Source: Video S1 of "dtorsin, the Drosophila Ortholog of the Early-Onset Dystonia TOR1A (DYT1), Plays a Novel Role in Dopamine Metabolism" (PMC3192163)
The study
The authors delete dtorsin, the only Drosophila torsin gene (ortholog of human TOR1A, the DYT1 dystonia gene), and compare the behaviour, appearance and biochemistry of mutant and control flies and larvae.

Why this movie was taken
It is the control recording for the larval locomotion assay; a companion movie shows a dtorsin mutant male. A single wandering third-instar larva, wild type for dtorsin (y w; the text cites this movie for males), was placed at the centre of 0.7% agarose in a 100 mm Petri dish, left 30 s to recover from handling, and filmed from above at room temperature on an evenly lit light box, through a stereomicroscope, with no obvious sensory cues. No drug is mentioned. Plain transmitted light, single panel; there is no fluorescent marker and the colours report nothing specific. The recording covers 60 s; the file has 1818 frames. No clock or scale bar is visible in the frames supplied. The paper does not say which end of the larva is which in these frames.

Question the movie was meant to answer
How does a control larva move when left free on a plain surface, in its body movements, their frequency and its direction of travel?

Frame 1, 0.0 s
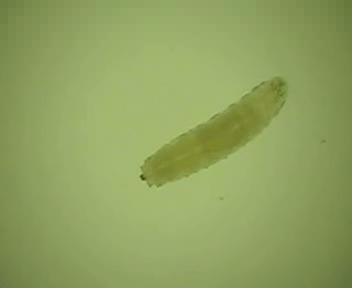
A larva crawls by passing waves of muscle contraction along a soft, fluid-filled body. In forward crawling, known from other work, the wave starts at the tail: segmental motor neurons, driven by pattern-generating circuits in the ventral nerve cord, fire in sequence, shortening each segment's body-wall muscles and lifting and advancing it. Ventral denticle belts then grip the substrate, while proprioceptors help time the handover between segments. Asymmetric contraction of the front segments swings the head and redirects the animal. At the wandering stage, larvae have stopped feeding and crawl persistently before pupariation. With no obvious cue on the agarose, this recording probes self-generated locomotion in a control with intact dtorsin: wave frequency, turning and path.

The larva is now fairly extended and gently curved, with no strongly shortened segment. One still cannot show whether it is resting or between waves. The serrated margins show repeated segmental folds and ridges, and the denser core is probably gut and fat body seen through the translucent body wall. The blunt end with a dark spot and small projections is probably the tail, with spiracles and sensory papillae, and the rounded, mottled end the head. The dark spot could instead be mouth hooks, so the direction of crawling must test this.

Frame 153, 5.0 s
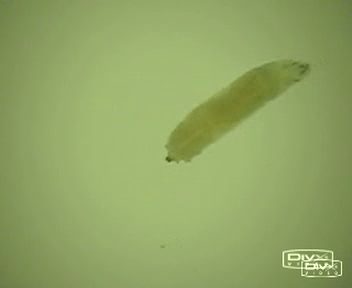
The larva is crawling steadily forward, which settles its polarity: the blunt end with the dark spot trails and is the tail, while the tapering end with dark mouthparts leads. Measured against specks on the agarose, because the dish itself shifts under the camera, the tail advances roughly 1.3 body lengths in all, or about a quarter of a body length per second. The advance comes in steps of about a fifth of a body length, one every 0.8-0.9 s, close to the 1.07 s stride reported for other third-instar larvae (PMC9199175). In each stride head and tail move forward almost together, then both hold for roughly 0.3-0.5 s. That fits a wave of contraction crossing the trunk between steps, with head and tail coupled like the two ends of a piston, as in other larvae.

The head alternates between a blunt, retracted form and a pointed, extended one, as expected when the front segments draw in as a wave arrives, then reach forward so that the mouth hooks can probably take hold. The front also bends mildly to one side and then the other, ending angled away from the trunk. This is probably steering by unequal left-right contraction, without a pause or a large turn.

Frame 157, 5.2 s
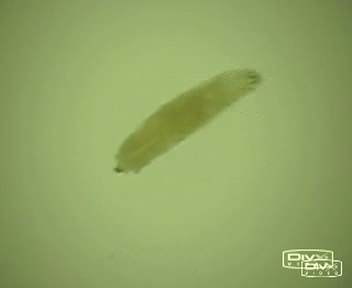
The larva holds its ground for this moment, little more than a tenth of a second. Its large apparent jump is the dish moving: a speck on the agarose shifts by almost the same amount as the dark-spotted tail and the head. The small gain in total length is within the blur.

A briefly stationary tail fits stepwise peristalsis. In the strides just before, head and tail stepped forward nearly together and then both paused, and here too the tail has just finished a step and the body is in its most drawn-in phase. In other studies the contraction crosses the trunk while the tail is planted, so this is probably the middle of a wave. At one stride every 0.9 s, the interval covers only about a seventh of a cycle, so it is not evidence that crawling has stopped.

The dark mouthparts look rearranged at the tip, perhaps as head muscles reposition the hooks, though motion blur could contribute. The gentle body bend persists without a new turn.

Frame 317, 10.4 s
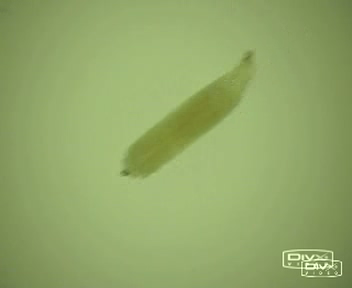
The larva resumes forward crawling and gradually bends its course, with the head leading the trunk. Against a faint mark that moves with the dish and so probably lies on the agarose, the tail advances a little over half a body length between 8.1 and 10.3 s, the earlier pace of a quarter of a body length per second. This supports reading the brief hold at 5.2 s as part of stepping, not a stop.

The front extends from its blunt form into a narrow, hook-tipped cone, then angles toward one side at 7.8-8.7 s. The trunk has rotated the same way by several degrees, and at 9.5 s the head is nearly back in line. At 10.4 s the head bends again to that side, more sharply. Stronger contraction on the inner side of the front segments probably sets each bend, and following waves draw the trunk around. Six strides pass in this interval, one every 0.8-1.1 s. In each, head-tail length rises and falls by roughly 8%, and head and tail step within about 0.2 s of each other before both pause.

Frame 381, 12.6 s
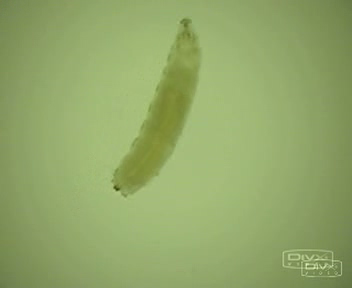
The larva is turning while still stepping, and the bend it began with its head is now passing back into the trunk. At 10.4 s only the front angled away from a nearly straight trunk; by 12.6 s the front is almost straight on its new heading and the curve lies mostly in the rear half. The head-tail axis rotates about 25 degrees, gradually, with no stop or reverse bend. The head probably sets the course and each wave draws following segments around it, with body-wall muscles shortening more on the inner side.

The stepping goes on at its usual rhythm through the turn. The body is most drawn in at 10.4, 11.5 and 12.3 s, with a pointed head and, in the last two, paired mouth hooks visible at its tip. In between the head broadens to a blunt form, as the wave probably reaches the front, and then shoots forward again. Strides of 0.8-1.1 s match those of the straight run, so turning does not require the larva to interrupt peristalsis. Dish movement prevents measuring distance.

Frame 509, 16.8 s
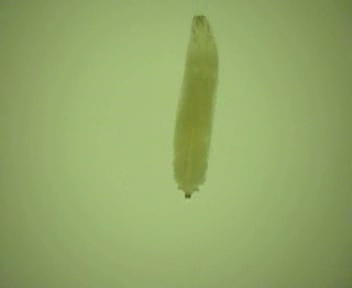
The larva is finishing its turn without stopping: the rear segments swing into line with the heading the front had already taken at 12.6 s. The head-tail axis rotates some 16 degrees further, and the bent trunk becomes almost straight by 16.8 s, so the head-first reading of the turn holds. The dark spiracles also move from one side of the tail to its midline, perhaps because a slight roll of the body is undone. Dark segmental notches along the margin come and go; they still show on the nearly straight body at 16.3 s, so they are probably ordinary folds or denticle belts, not creases made by the bend alone.

Relative to a faint mark on the agarose, the tail advances nearly half a body length between 13.1 and 15.2 s, matching the earlier pace. Five strides pass, one every 0.8-1.1 s. In each the head broadens, reaches out in a narrow cone while the tail steps up, and then both ends hold. The body stretches and draws in by roughly 10% per stride and is in its drawn-in phase at 16.8 s.

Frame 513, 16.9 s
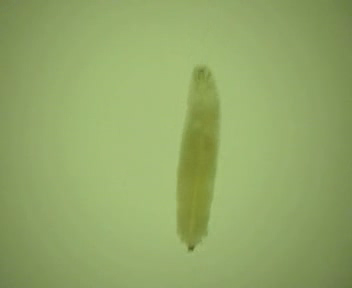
The larva keeps its posture and heading for this tenth of a second and is not crawling backward, although its whole body shifts tailward by over a quarter of its length. The head tip, the gut region and the dark spiracles all shift almost equally, so the dish was most likely moved to recentre the animal; no clear mark on the agarose is available to confirm it. In other larval studies, backward crawling uses waves running from head to tail, and even a fast one would not carry the body this far in 0.1 s.

The trunk stays nearly straight on its new heading, so the completed turn holds. The head is still blunt, with the mouthparts near its tip, and the roughly 2% gain in length is within the blur. The tail papillae look less spread, perhaps as the last segment draws in, though blur could hide them. This is too small a part of a one-second stride to show whether a new wave has begun.

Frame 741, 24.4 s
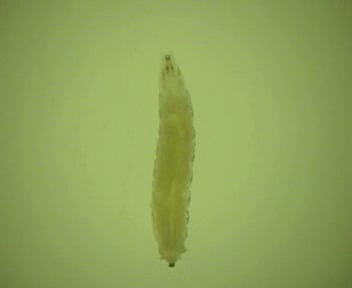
The larva pauses its stepping for about a second and a half and sweeps its head, the first real break in its crawling. Until 22.2 s strides continue at about one every 0.9 s, with the front leaning one way at 19.4 s and the other at 21.9 s. From about 22.8 s the rhythm stops: the body stays stretched, the tail lies motionless from 23.4 to 24.2 s, and the front first swings sharply to the opposite side, then mostly opens out again by 24.4 s. Longitudinal muscles of the front segments probably contract on one side alone while the trunk is at rest. In other larvae, reorientation likewise interrupts peristalsis with head sweeps driven by one-sided contraction of anterior segments (PMC3156121).

This sweep leads to no turn within the interval: the head-tail axis is only a few degrees from its line at 16.9 s. The body is about 14% longer than then, near its longest so far, as expected when no wave is shortening the trunk. At 24.4 s the tail has just begun to move up toward a nearly still head, so a new wave is starting at the tail. No agarose mark is available, but the exactly still tail makes dish movement an unlikely explanation.

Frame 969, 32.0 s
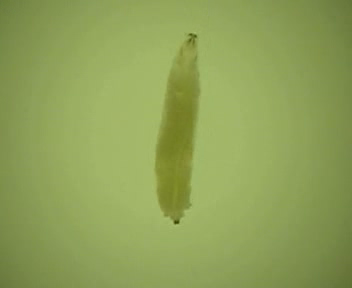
The larva restarts its crawling from the tail and keeps much the same course, steering by small swings of the front. In the first wave after the pause the tail draws up by about a tenth of a body length by 24.9 s toward an almost stationary head; both ends then hold, and the head reaches forward at 25.2-25.5 s as the tail steps again. This order is direct support for contraction travelling from tail to head, and suggests that one wave takes most of a second to cross the body. Head and tail then step together because one wave reaches the front as the next one starts behind.

The front leans to one side at 27.0 s, is nearly back in line at 28.2 s, and lies to the other side at 29.5 and 32.0 s. The head-tail axis ends only about 6 degrees from its 24.4 s line, so opposing left and right contractions of the front segments probably almost cancel over several strides. Seven strides pass, about 1.0 s each, slightly slower than before the pause. The body is drawn in at 28.2 and 32.0 s and fully extended at 29.5 s. The darker mid-trunk in the drawn-in phase may be shortened, thicker segments or shifted gut.

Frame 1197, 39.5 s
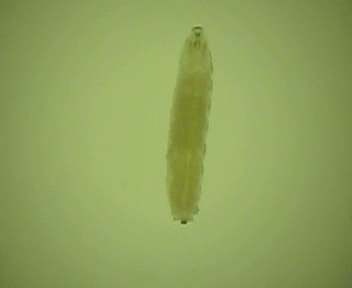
The larva makes a turn and then undoes it while still stepping, so it ends on almost its original heading. Its front bends to one side at 33.2 s. By 34.5 s the trunk has swung the same way, rotating the head-tail axis about 10 degrees, but the front is already angling back. It bends the opposite way by 35.4 s with the curve in the mid-trunk; the body then straightens by 38.3-39.5 s, within about a degree of its 32.0 s line. Unlike the earlier weaving, this bend reached the trunk before being countered. Opposite-side longitudinal muscles probably contracted strongly enough in the following strides to cancel it, a self-generated correction as far as the scene shows.

Seven strides pass, most of them 0.8-1.1 s long, but the one in which the front swings back lasts about 1.6 s. Its body stays stretched from about 35.0 to 35.6 s before it shortens, and the next stride is also slow, at 1.2 s. The larva thus seems to hold back the next wave while it redirects its head, briefly, without a full stop being established. Dish movement hides the distance covered.

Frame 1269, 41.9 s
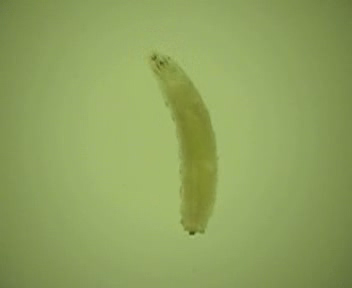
The larva starts another turn, again head first, with the bend then spreading into the trunk. At 39.5-39.9 s the body is nearly straight, reaching out once and growing blunt in front again. By 40.3 s the front has narrowed into a cone with the mouth hooks at its tip, still in line. The head then swings sharply sideways by 40.7 s, with the curve confined to the front quarter. It stays angled as a cone at 41.1 s, then draws in to a blunt tip by 41.5 s as the curve broadens to mid-trunk at 41.9 s. The head-tail axis has rotated about 16 degrees, but the rear segments still lie near the old heading. Longitudinal muscles on the inner side probably shorten first in front, then farther back.

The tail flares and looks flat-ended near 39.7, 40.7 and 41.8 s, each time as the body is longest, with the spiracles protruding more in between. Strides are therefore about 1.05 s apart, only slightly slower than in straight crawling, and stepping continues through the turn. Dish movement still hides the distance covered.

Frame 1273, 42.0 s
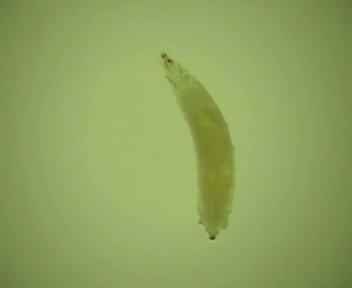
The larva sharpens its head into a cone while holding the turn, so it is probably completing the reaching part of a stride. Within about 0.1 s the blunt front becomes narrow, with the mouth hooks at its tip. The head-to-tail span grows by roughly 3%, and the body axis rotates slightly further into the bend. Circumferential narrowing of the front segments, together with hemolymph pressure, probably drives the reach as longitudinal muscles relax.

The tail changes just as quickly, from flat-ended to tapered, with the spiracles projecting behind the papillae. This is the usual order in the strides so far: the front broadens first, the tail flares as the body becomes longest, and then the tail closes while the head is a planted cone. The two ends therefore keep a regular phase relation, as expected if hemolymph, gut and successive waves couple them. The sideways shift of the whole body is most likely dish movement, since peristalsis would not carry the trunk broadside this fast, so the tail's true advance cannot be judged.

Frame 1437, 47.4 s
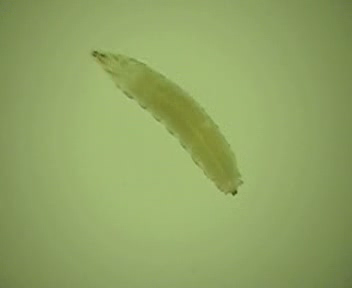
The larva completes its turn and then starts a second one toward the same side, so its redirection builds up over successive strides. The rear segments swing into line with the front, leaving the trunk nearly straight at 43.8-44.7 s. At about 45.3 s the head swings sharply the same way within roughly a tenth of a second, and by 47.4 s the curve has spread through the trunk. The head-tail axis rotates about 30 degrees overall with no reversal, probably through repeated inner-side longitudinal contraction, unlike the cancelled turn at 33-39 s.

Five strides pass, mostly 0.8-1.1 s each. The one containing the sharp head swing is longer, about 1.2 s: the body stays extended at 45.3-45.7 s while the front bends, and only then shortens. The larva thus seems to delay a wave slightly as it redirects its head, without a full stop. Segmentally spaced dark notches appear along the inner margin during the second bend. They are clearest when the body is stretched, so they are probably ordinary folds or denticle belts, though bending may accentuate them. Distance remains unresolved.

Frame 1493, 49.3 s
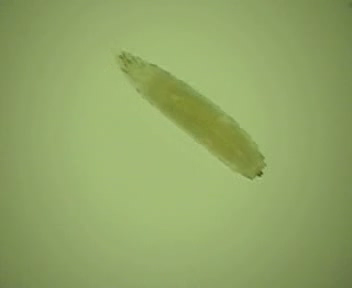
The larva completes its second turn while continuing to step: the rear swings into line with the front, and the bent trunk is nearly straight by 49.0 s. The head-tail axis rotates only about 5 degrees further, so the front had already set most of this course.

Stepping is regular, at about one stride every 0.9 s. The hook-tipped cone recurs at 47.4 and 48.4 s, the tail is widest near 47.5 and 48.4 s, when the body is longest, and the head is blunt at 48.1 and 49.0 s. The body shortens roughly 10% by 48.1 s, re-extends, then shortens again. In both cycles the tail flares before the head draws in, consistent with contraction travelling tail to head, although no single segment can be followed.

At 48.4 s, with the body stretched, dark segmental notches line both margins, as expected of ordinary folds or denticle belts. Dish movement still hides distance.

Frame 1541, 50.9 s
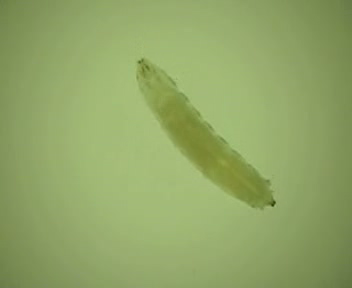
The larva begins another head-first turn without halting its stepping, this time toward the side opposite to its two preceding turns. The front is still in line at 49.8 s. By 50.1 s the head has stretched into a hook-tipped cone and swung sharply aside, and by 50.9 s the curve reaches mid-trunk while the rear keeps closer to the old heading. The head-tail axis rotates about 8 degrees, probably because longitudinal muscles on the inner side shorten first in front.

The head-tail span peaks at 50.1 s, drops about 9% by 50.4 s, and has recovered by 50.9 s without yet shortening again. The stride that ends at 50.4 s lasted about 0.8 s; the one that follows, in which the bend spreads, is already slower. A narrow head at 49.6 s came without matching lengthening: the front also stays a cone while planted, so head shape alone does not mark each reach.

Dark segmental notches line the inner margin at both length peaks but fade when the larva is shortest. That argues against simple compression folds and fits segment borders or denticle belts that show best when stretched. Dish movement still prevents measuring distance.

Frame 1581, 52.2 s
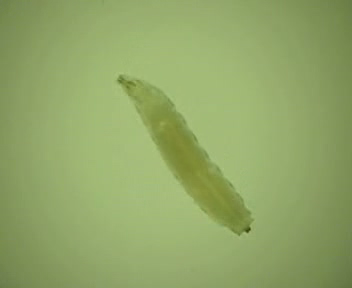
The larva finishes drawing its rear into the current turn, then swings its head to the opposite side, probably starting a counter-steer without stopping. Through 52.0 s the head-tail axis rotates about 7 degrees further in the original direction and the body bend eases. At 52.2 s the front quarter angles sharply back while the trunk keeps its new heading. Longitudinal muscles on the side that had been outer probably now shorten in front; whether the trunk follows is not yet visible.

Stepping continues, a little slower in the turn: about 1.2 s separates the drawn-in phases at 50.4 and 51.5 s. The head-tail span peaks at 51.1 s, falls about 13% by 51.5-51.7 s, then recovers. As it shortens, the tail moves up toward a nearly stationary head; the head then reaches out from a nearly stationary tail. The two ends are thus less synchronous here than in the straight run, perhaps because the front and rear halves lie on different headings, although no agarose mark rules out dish movement.

Notches persist along the same trunk margin after the front reverses its bend, so the bend alone does not produce them.

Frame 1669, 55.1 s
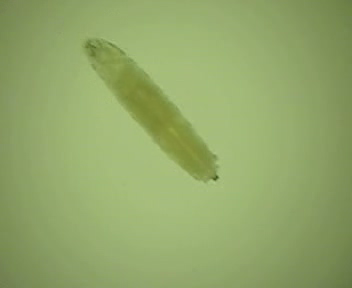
The larva holds its tail still for nearly a second while its head sweeps to the new side, then crawls on with only a slight change of course. A speck on the agarose makes this measurable. The tail finishes a step by 52.6 s, then gains only about 4% of a body length until 53.5 s, while the stretched front swings and leans most strongly near 53.3 s. The head then reaches out along the trunk and plants. This is a second brief interruption of peristalsis with a head sweep, shorter than the one at 23 s. The trunk straightens behind it, and by 55.1 s the head-tail axis has rotated back only about 4 degrees, a partial correction of the preceding turn.

Stepping restarts from the rear: from 53.6 to 54.0 s the tail advances about a seventh of a body length toward a stationary head, and only from about 54.2 s do both ends step forward together. That is the sequence expected of a wave starting at the tail, perhaps with mouth hooks as the front anchor. The tail covers half a body length in 2.5 s, slightly below the earlier pace because of the hold.

Notches line both margins in the extended body and fade in the shortened one. The final tailward shift is probably dish movement.

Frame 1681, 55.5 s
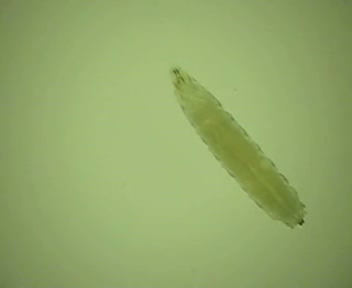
The larva reaches forward into the next stride, probably by re-extending its front segments after the drawn-in phase at 55.1 s. Within about 0.1 s the blunt head becomes a narrow cone and the head-tail span grows by roughly 7%. It stays near that length through 55.5 s, when the paired mouth hooks and dark mouthparts behind them are clear at the tip. Circumferential narrowing in front, with hemolymph pressure and relaxing longitudinal muscles, could drive so quick a reach. The head-tail axis changes about 4 degrees, mostly as the tip reshapes, so no new turn is established.

Segmental notches return along both margins in the extended body, again without needing a roll, though the earlier frames are blurred.

The tailward shift of about half a body length is too fast for backward crawling. By 55.5 s a speck, probably the one on the agarose used earlier, has moved tailward even farther than the larva, which confirms dish movement. Relative to it the tail has gained about a tenth of a body length since just before 55.1 s, so the larva is still advancing.

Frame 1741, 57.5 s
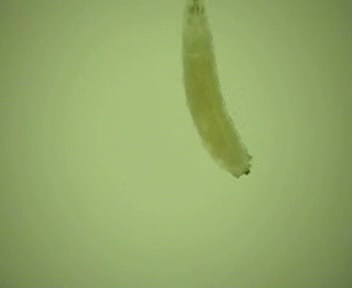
The larva turns head first again while stepping, and grip and reach can be followed within single strides. The front angles aside by 56.2 s, the curve then spreads through the trunk, and the head-tail axis rotates rather more than 20 degrees, probably as inner-side longitudinal muscles shorten from front to rear.

A speck that shifts with the dish before 55.8 s, then stays still, is probably on the agarose. Relative to it, the tail advances about a tenth of a body length by 55.8 s, mostly ahead of the head. The head then reaches forward about a quarter of a length by 56.5 s, and holds while the tail draws up by 56.8 s. The mouth hooks, splayed at the tip then, may be anchoring it. During this turn the two ends advance more in alternation, unlike the near-joint steps of the straight run. The body is most drawn in at 55.9 and 56.8 s, a stride of about 0.9 s, and is lengthening again near 57.2 s, when the head leaves the field. The tail covers roughly 0.2 body lengths per second, close to the earlier pace.

Notches now line mainly the inner margin, so bending probably does accentuate them.

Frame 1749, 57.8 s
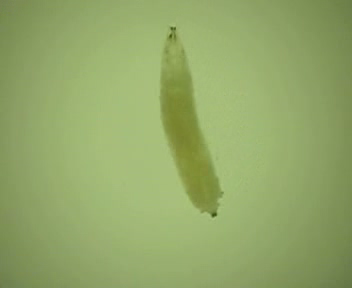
The larva brings its head to a full reach and begins to relax its bend, probably the extension part of another stride. Within about 0.1 s the broad front narrows to a cone with the paired mouth hooks at its tip, and the distance from mouthparts to spiracles grows by roughly 8%. Circumferential narrowing in front, with hemolymph pressure, probably drives this. Part of the gain comes from the tail, where the spiracles swing out behind the papillae. The larva then holds this form through 57.8 s.

The rear lies slightly more in line with the front, so the turn is probably finishing. The marginal notches are hard to see, but the dish is moving and the frames are blurred, so this says nothing about their cause.

Gut and tail papillae shift tailward almost equally, by about a fifth of a body length, so this is probably dish movement, not backward crawling.

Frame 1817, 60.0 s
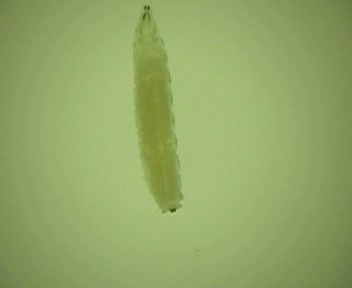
The larva completes its turn without pausing: the rear segments come into line behind the front, the head-tail axis rotates 5-7 degrees further the same way, and the trunk is nearly straight by 60.0 s. Inner-side longitudinal muscles are probably relaxing toward left-right balance.

A speck, probably on the agarose, lies beside the rear trunk at first and behind the tail by the end. Relative to it, the tail advances about half a body length in 2.2 s, matching the earlier pace. The body is longest near 58.3, 59.1 and 60.0 s, so strides last 0.8-0.9 s. Once the body is straight, head and tail again step nearly together: both advance from 58.9 to 59.3 s, both almost stop until 59.7 s, and both move on by 60.0 s. Notches line the former inner margin of the now straight, stretched body, so they do not depend on bending alone.

Across the minute, this control shows persistent forward peristalsis, about 60 strides, with head-led turns and no established backward crawling. Its only clear interruptions are the head sweep near 23 s, about 1.5 s long, and the shorter one near 53 s.

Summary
Larval crawling depends on ventral nerve cord circuits that, as known from other work, drive waves of segmental muscle contraction from tail to head, while denticle belts and mouth hooks grip. This larva crawled forward in every period with a usable agarose mark, at about 0.2-0.25 body lengths per second (0-5, 8-10, 13-15, 52-57 and 59-60 s). Strides can be counted throughout: about 60 in the minute, typically 0.9 s each, with length changing by about 8%. In straight crawling head and tail stepped forward together, then both held; in turns they were less synchronous. After a pause the tail moved first and the head followed (24-25 and 53.6-54.3 s), as expected of tail-to-head waves.

Turns began in the head and spread rearward as it stepped (10-17, 41-49, 50-52, 56-60 s), probably through stronger contraction on the inner side. Some bends stayed in the front (19-32 s) or were cancelled (33-39 s). Twice the head swept while the tail stayed put: for about 1.5 s near 23 s and 0.9 s near 53 s. Neither sweep produced a large turn.

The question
The control larva moves by persistent forward peristalsis at about 60 strides per minute, close to the 1.07 s stride of other third-instar larvae (PMC9199175). The rhythm is regular: most strides last 0.8-1.2 s, and the longest gap, 2.6 s, contains the head sweep at 23 s. No backward crawling was established. Direction is clear: compared with 0 s, its heading had rotated about 50 degrees to one side by 16.8 s and 107 degrees by 49 s, then returned to a net 60 degrees by 60 s. Dish movements hide the complete path and distance. One larva cannot show what is typical, and no mutant is seen here.

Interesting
1. Head swings do not always become turns: the trunk follows at 10-17 s but not after the sweep at 23 s. Large turns need no pause, while the two clear pauses led to almost no turning. Front and trunk steering may be partly separate. I am fairly sure of the pattern, not the cause. Test: track midline curvature in many larvae while silencing thoracic or abdominal motor circuits.

2. The two largest turns (10-17 and 41-49 s) go the same way, while those at 50-52 and 56-60 s go the other. This could be chance, individual bias or an unseen cue such as a light gradient. Confidence is low. Test: film the same larvae repeatedly, rotating the dish and lighting.

3. The tail flares once per stride, when the body is longest and just after the head is bluntest, a phase relation that holds through straight runs and turns. One wave may end at the head as the next begins at the tail, with hemolymph and gut helping to couple the ends. I am confident of the rhythm and phase, less of the cause. Test: image muscle calcium with gut and tail position at high speed on a fixed dish, especially as crawling restarts after a pause.

